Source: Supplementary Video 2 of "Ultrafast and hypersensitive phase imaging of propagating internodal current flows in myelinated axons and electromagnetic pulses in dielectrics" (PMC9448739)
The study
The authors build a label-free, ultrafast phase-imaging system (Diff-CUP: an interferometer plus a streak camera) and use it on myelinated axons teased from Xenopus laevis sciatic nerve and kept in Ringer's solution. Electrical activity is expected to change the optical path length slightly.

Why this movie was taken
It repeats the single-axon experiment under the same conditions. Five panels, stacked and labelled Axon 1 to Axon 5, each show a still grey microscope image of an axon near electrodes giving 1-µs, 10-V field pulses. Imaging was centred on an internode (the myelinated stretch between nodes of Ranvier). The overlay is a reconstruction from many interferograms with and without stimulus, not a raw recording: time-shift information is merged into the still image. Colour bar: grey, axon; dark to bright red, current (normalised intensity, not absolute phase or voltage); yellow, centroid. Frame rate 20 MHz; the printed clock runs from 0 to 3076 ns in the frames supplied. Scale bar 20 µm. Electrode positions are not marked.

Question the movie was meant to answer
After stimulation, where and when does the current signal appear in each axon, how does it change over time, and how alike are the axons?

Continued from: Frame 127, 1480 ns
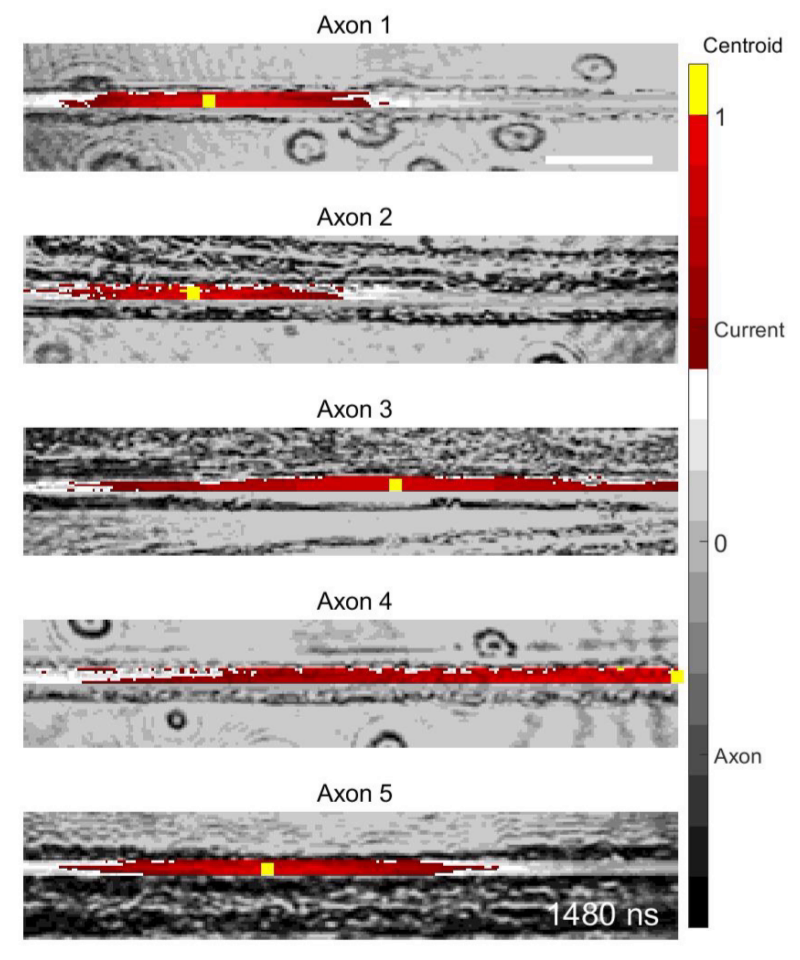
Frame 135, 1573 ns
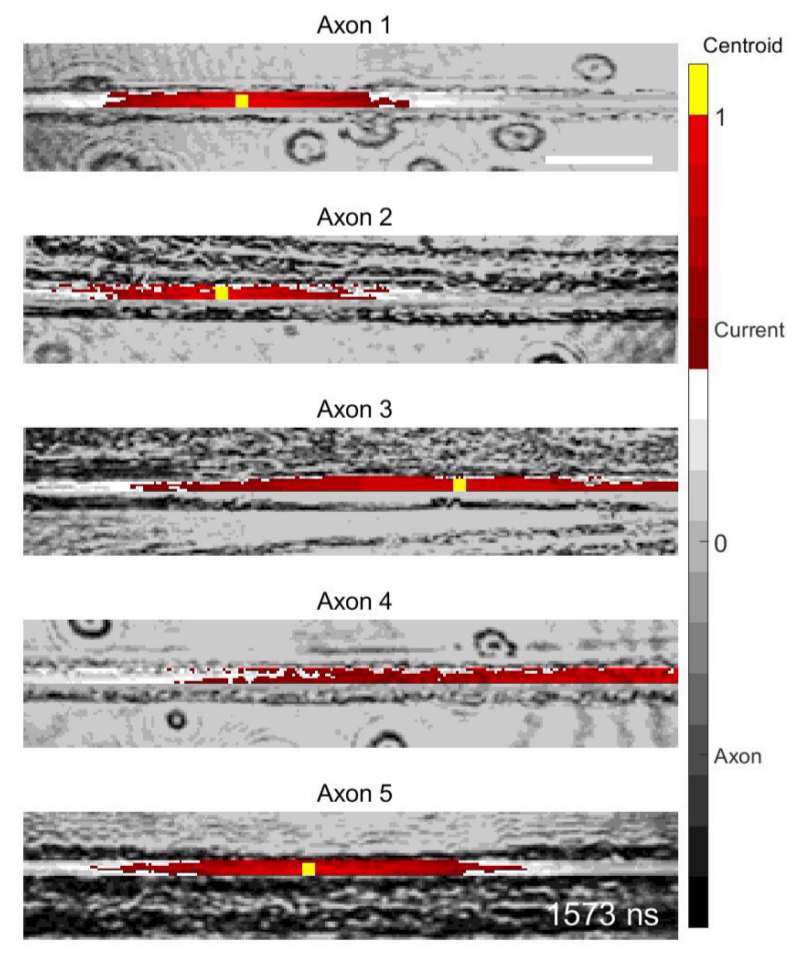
All five internodes pass the pulse on as a travelling wave, because the fall in current now moves along the fibre as the rise did. Over 93 ns the crests advance about 6 µm in Axon 1, 5 in 2, 12 in 3 and 8 in 5, while the trailing edges move about 8, 5, 12 and 6 µm, and 17–19 in Axon 4. Axon 4's crest leaves the imaged stretch by 1526 ns, though strong current persists there.

If the axolemma and myelin simply discharged everywhere when the field ended, the whole internode would fade together. Instead each segment falls in turn, so it probably follows a delayed copy of the drive. A fixed waveform time-shifted during reconstruction would look the same.

Axon 2's entry end has now cleared by about 5 µm, putting its whole 63-µm pulse in view. Divided by its speed, that again gives roughly 1 µs, as in Axons 1 and 5.

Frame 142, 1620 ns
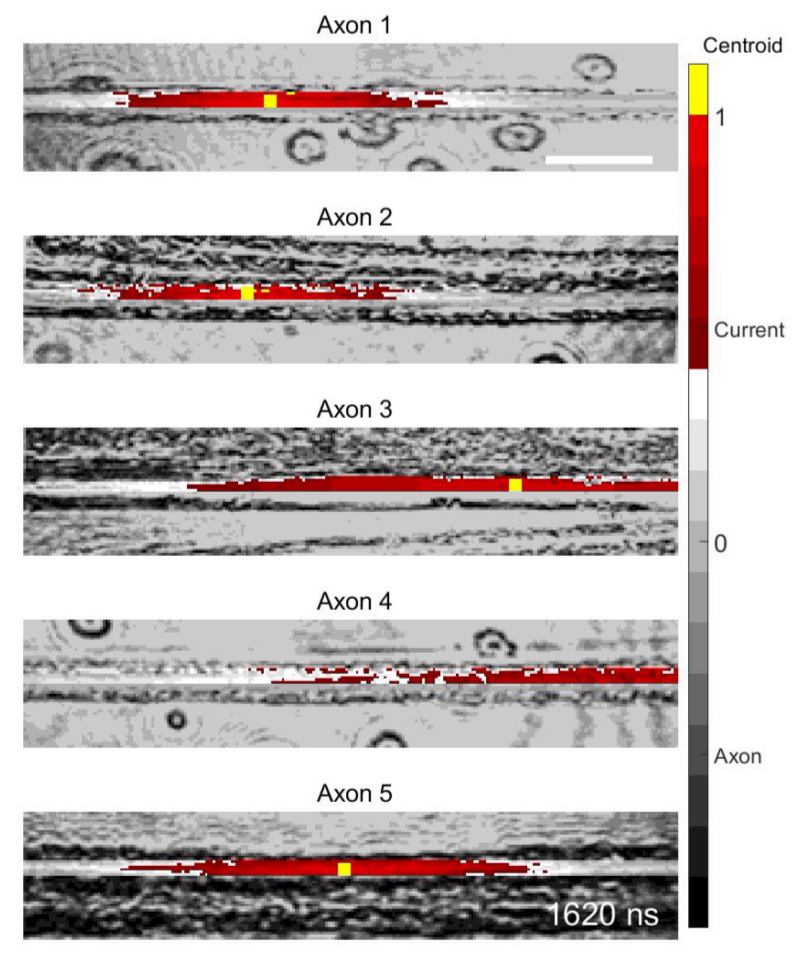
All five internodes keep relaying the pulse at their own pace, with no sign of it spreading or fading. The crest advances about 5 µm in Axons 1 and 2, 7 in 5 and 10 in 3, and Axon 4's trailing edge moves about 15. The printed 47 ns would imply a sudden doubling of speed everywhere, but the clock advances in steps while the crests move evenly, so pace probably has not changed.

Axons 1, 2 and 5 still hold pulses about 62, 63 and 80 µm long. Direct pickup of the electrode field in conductive Ringer's would be nearly simultaneous along so short a stretch, so the delay suggests current carried by the fibre, unless the reconstruction's time shifts created it.

Axon 4 is now on its falling phase throughout the view: its near third has largely cleared and its far end has weakened. Its tail breaks into patches, probably from uneven resting contrast rather than patchy membrane discharge.

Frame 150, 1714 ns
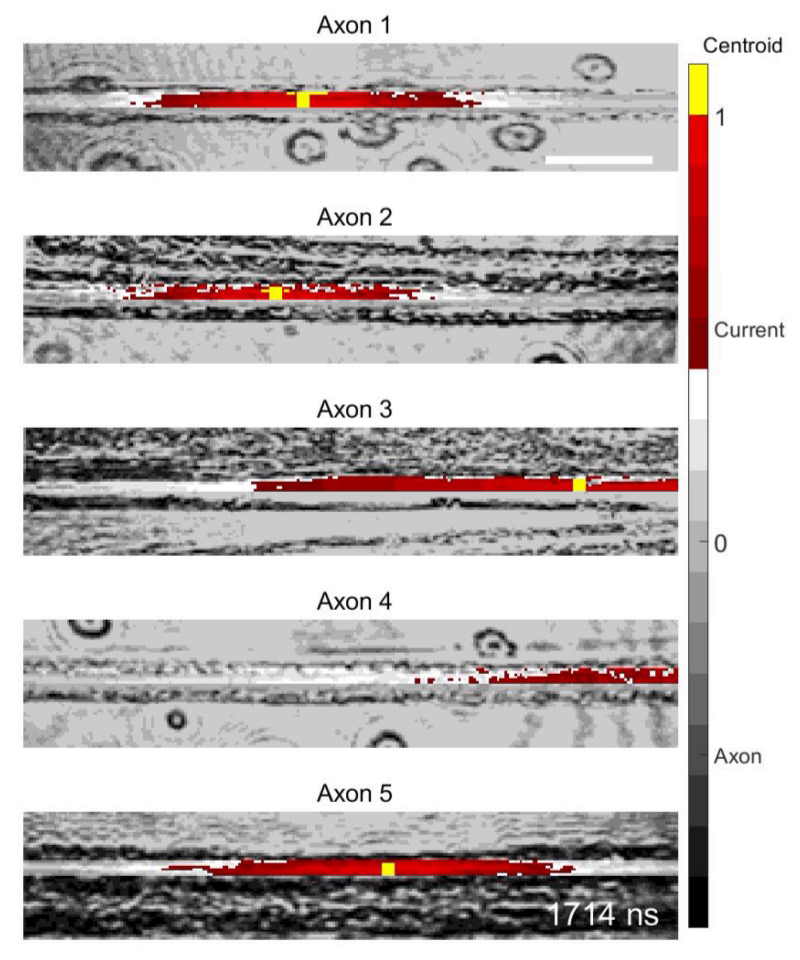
All five internodes continue to pass the pulse on, each segment discharging in the order it charged. The crest advances about 6 µm in Axon 1, 5 in 2, 12 in 3 and 8 in 5, or roughly 55–125 m/s, agreeing with the earlier pace.

In Axon 3 current still stretches about 61 µm behind the crest, compared with about 32 in Axon 1 and 42 in 5. Divided by each fibre's speed, these tails all last about 0.5 µs, close to the rise time. The local waveform is therefore similar and roughly symmetric, and speed sets its length, as expected of a relayed drive or of one waveform time-shifted in reconstruction.

Axon 4 is furthest into recovery: current has cleared about 31 µm more, its far end is weaker, and its entry end is fading from white toward resting grey. That edge outruns its former crest, probably because a shallow, patchy tail drops below threshold over a long stretch almost together, not because conduction sped up.

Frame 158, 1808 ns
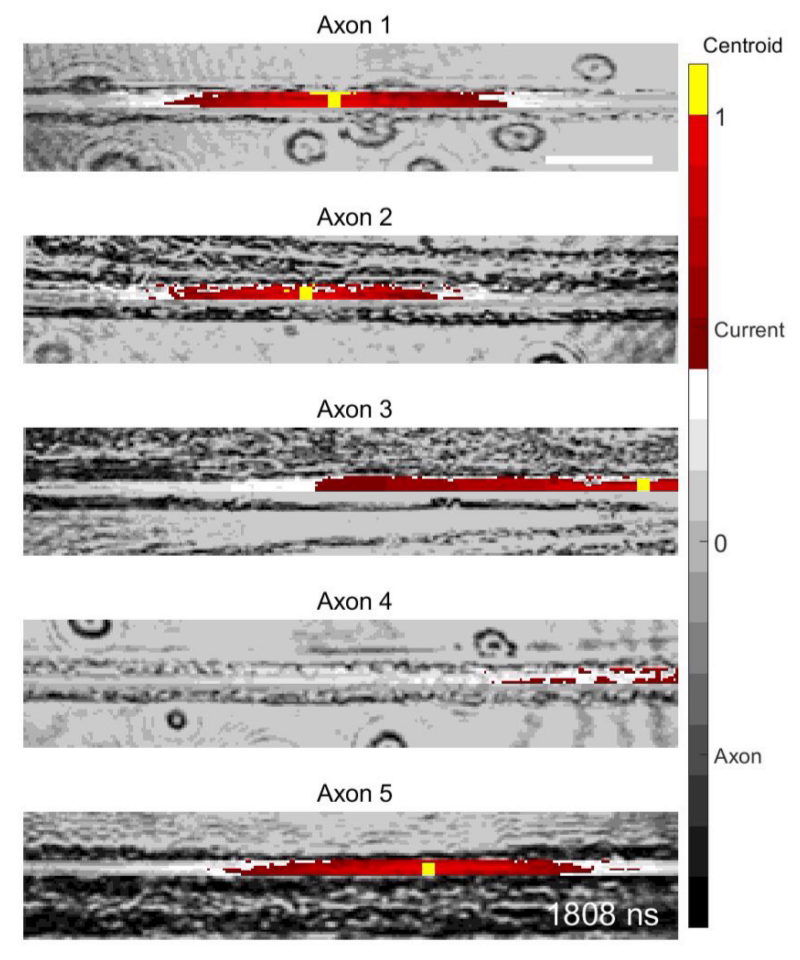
All five internodes are still relaying the pulse, and the stretches it has left are now returning toward rest. The crest advances about 6 µm in Axons 1 and 2, 12 in 3 and 7–8 in 5, keeping each fibre's pace and leaving Axon 3's crest about 7 µm from the far end. Axon 3's tail stays about 61 µm long, so its discharge follows the crest without the stretching expected of passive cable spread, unless reconstruction fixes the waveform.

Behind each tail the lightened core grades back toward resting grey at the entry end. The residual signal I noted at 1480 ns therefore fades soon after the current drops, suggesting that the axolemma and myelin recover without lasting change.

Axon 4's last 33 µm thins into patches, mostly in the lowest band, while its trailing edge gains only about 17 µm, against 30 before. A shallow signal crossing threshold over uneven resting contrast probably explains both rates better than changing conduction.

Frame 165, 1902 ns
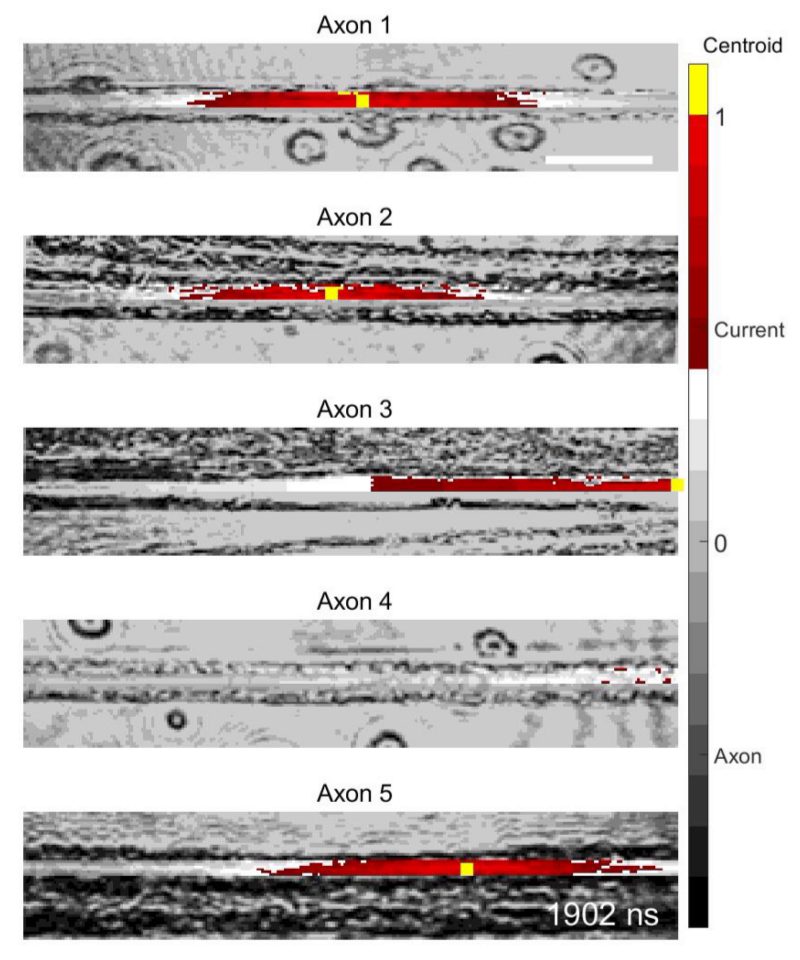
All five internodes are still relaying the pulse, and Axon 4 has nearly finished: its far end is down to scattered, lowest-band points in the last 14 µm or so, about 0.4 µs after its crest left. That matches the falling phase in the slower fibres, so the axolemma and myelin probably discharge on a similar time course in each axon, with conduction speed setting when it ends.

Axon 3's crest now reaches the far end. The centroid pins there while the trailing edge continues about 10 µm, so the pause reflects the limit of the view, not stalled current. The lightened zone behind its current moves along at an almost constant 16 µm width, again suggesting a rigid waveform, either relayed by the fibre or imposed by reconstruction.

Crests advance about 5 µm in Axons 1 and 2 and 7 in 5. Axons 1 and 2 keep pulses near 65 and 59 µm, with no clear spreading, while Axon 5's faint leading current nears the far end.

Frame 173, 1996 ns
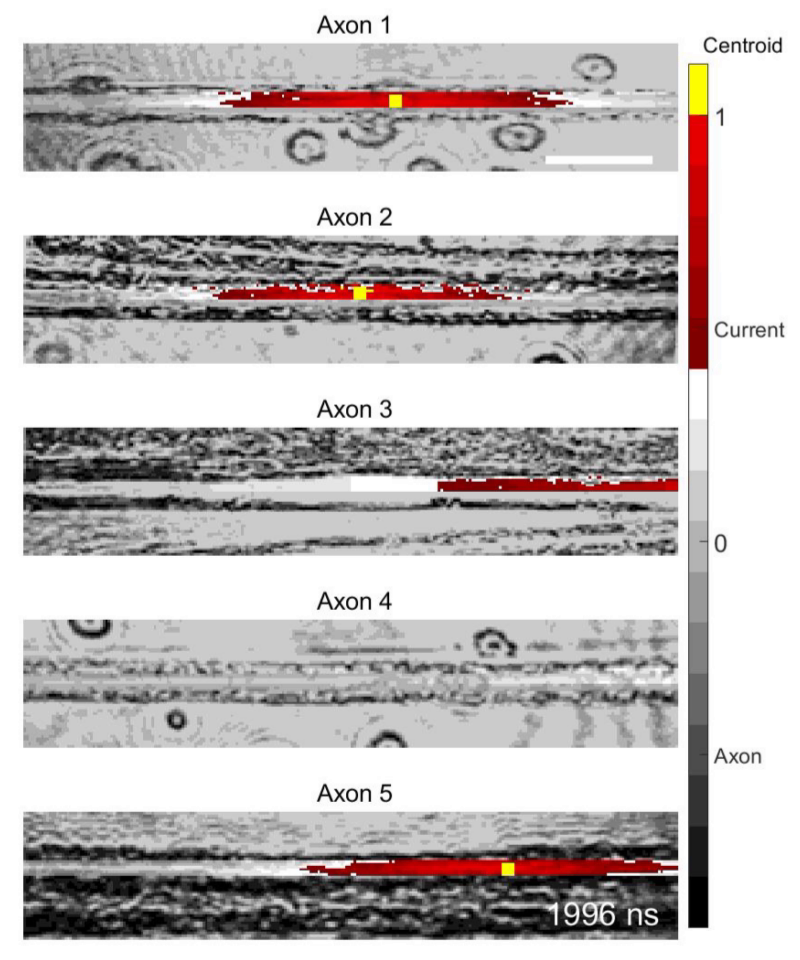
Axon 4's current is the first to clear: its last points drop out by 1996 ns, leaving a lightened core that is strongest over roughly the final 30 µm and fades toward resting grey nearer the entry end. Current was present somewhere in view for about 1.55 µs, which fits a local pulse near 1 µs plus roughly 0.5 µs of transit. No second wave or returning current follows, so the axolemma and myelin probably just discharge; an action potential from nodal channels would take far longer than this window.

Axon 3's crest has left the view, so all of its visible stretch is now on the falling phase. Its trailing edge advances about 12 µm, leaving some 45 µm of current, with the 16-µm lightened zone still following unchanged.

The crests advance about 6 µm in Axon 1, 5 in 2 and 8 in 5, at their earlier pace. Axons 1 and 2 keep pulses of about 66 and 60–63 µm, while Axon 5's leading edge reaches the far end.

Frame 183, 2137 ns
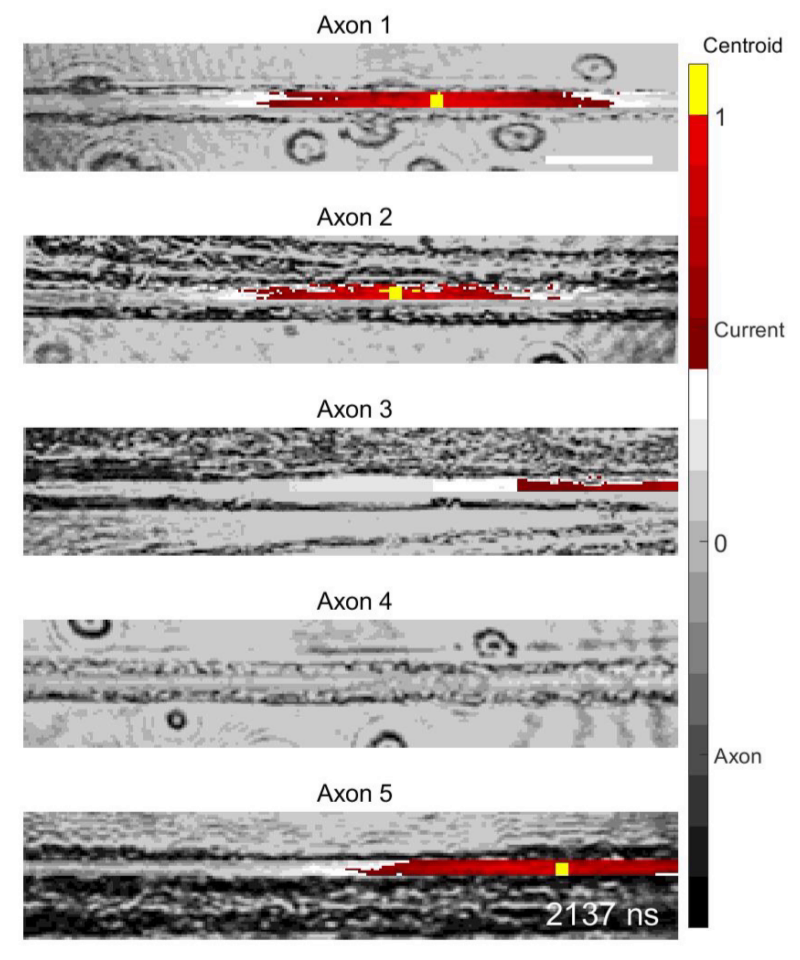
Axon 4 continues to recover: the lightened core in its last 30 µm dims to roughly one grey step above rest at the far end, while the near half is already close to its resting level, with no second wave. Its axolemma and myelin are therefore still returning smoothly toward rest, which suits brief, reversible charging better than field-induced membrane damage, though slower or sub-threshold effects would be missed.

The other four internodes keep conducting or discharging. The crest advances about 8 µm in Axon 1, 7 in 2 and 10 in 5. The printed interval makes this look slower, but allowing for the clock's 47-ns steps it matches their earlier 59–85 m/s. Axons 1 and 2 hold pulses near 66 and 60 µm, so neither loss nor spread is evident late in transit. Axon 5's rising phase now runs beyond the view.

Axon 3 continues to discharge in sequence: its current clears a further 15 µm, leaving about 30 µm, all in the lower bands. The lightened zone behind stays 16 µm wide, and the next paler grade trails it, so recovery is as orderly as charging, whether relayed by the fibre or fixed by reconstruction.

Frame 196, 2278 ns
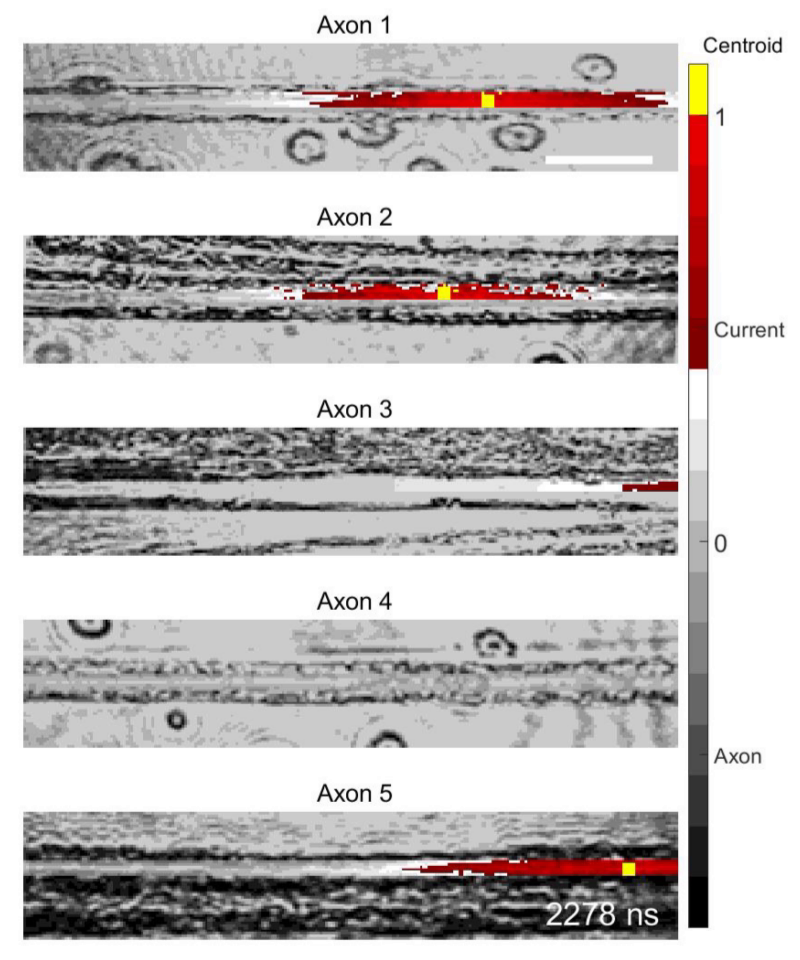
All five internodes remain on course: three still relay the pulse, Axon 3 is close to emptying, and Axon 4's faint remaining lightening keeps fading with no rebound current. The crest advances about 10 µm in Axon 1, 9 in 2 and 12–13 in 5. Averaged since 1996 ns to smooth the clock's steps, that is roughly 55–80 m/s, matching their earlier pace.

Axons 1 and 2 travel almost alike although one lies largely free and the other beside nerve tissue. Neighbouring tissue may therefore matter less than the fibre's own axoplasm and myelin, though one pair of fibres cannot settle this. Axon 1's leading edge is now within about 2 µm of the far end, its pulse still about 67 µm long.

Axon 3's current retreats a further 20 µm, leaving about 10 µm in the lowest band. The lightened grades behind it follow at unchanged widths of about 16 and 26 µm, so discharge keeps its order to the end, whether relayed or set by reconstruction.

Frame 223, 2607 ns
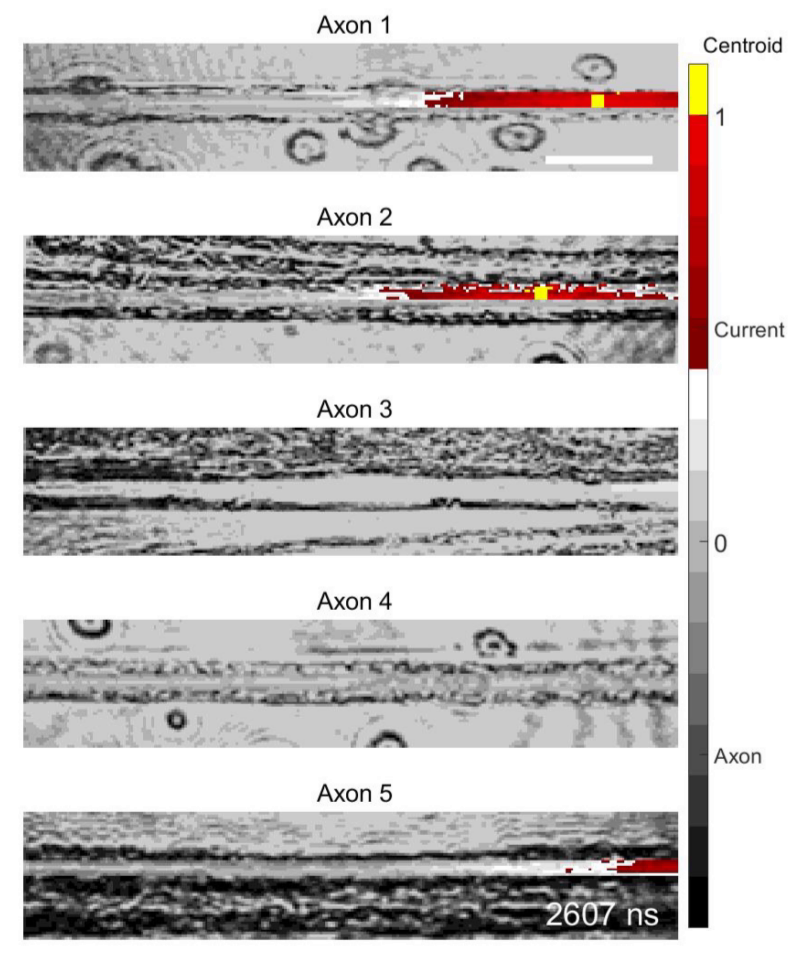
Axon 3 becomes the second internode to finish: its current is gone by 2372 ns, and only a lightened core over the last 12 µm remains. Current was in view for about 1.9 µs, as expected from a local pulse near 1 µs plus roughly 1 µs of transit. Axon 4 fitted the same sum with half the transit, so the fibres probably share one drive and differ mainly in conduction speed. A shared waveform time-shifted in reconstruction would give the same result.

Axon 5's crest leaves the view between 2419 and 2466 ns, and it then discharges in sequence, leaving scattered lower-band current in the last 20 µm or so. Axons 1 and 2 still relay the pulse, their crests advancing about 21 and 18 µm, roughly 62 and 55 m/s. Their tails stay 30–34 µm long, so the slow fibres still show no clear spreading. Axon 4 stays at rest, and no returning current appears in any fibre.

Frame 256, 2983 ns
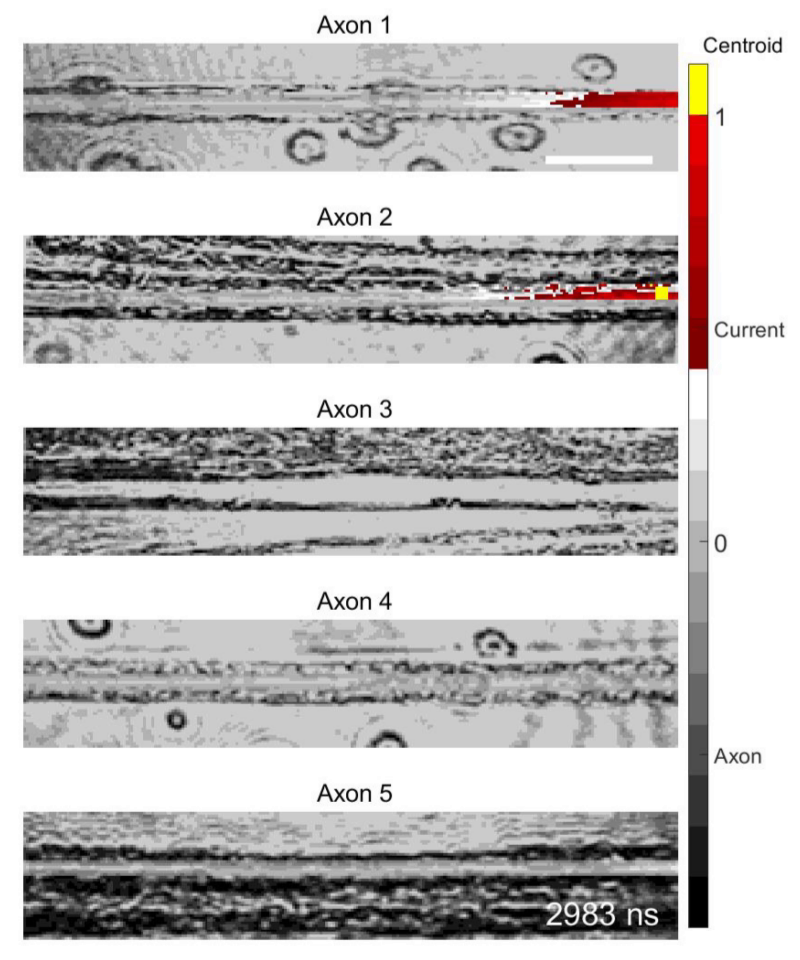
Axon 5 becomes the third internode to finish: its last scattered current disappears between 2795 and 2842 ns, and the lightened core left at its far end then fades close to resting grey. Current was in view for about 2.4 µs, near the sum of a 1-µs local pulse and 1.5 µs of transit, so its late finish probably reflects slower travel rather than slower membrane discharge. Axon 3's last lightened stretch has also recovered, and Axon 4 stays at rest.

Axon 1's crest reaches the far end at about 2842 ns and has left by 2936 ns, so its remaining 23 µm or so of current is all falling phase. Axon 2, the slowest, still relays its crest, which advances about 22 µm (roughly 60 m/s) with a tail near 29 µm. The pulse therefore keeps its pace and length almost to the end of the longest transit. As before, faithful relay by axoplasm and myelin or a waveform time-shifted in reconstruction could explain this.

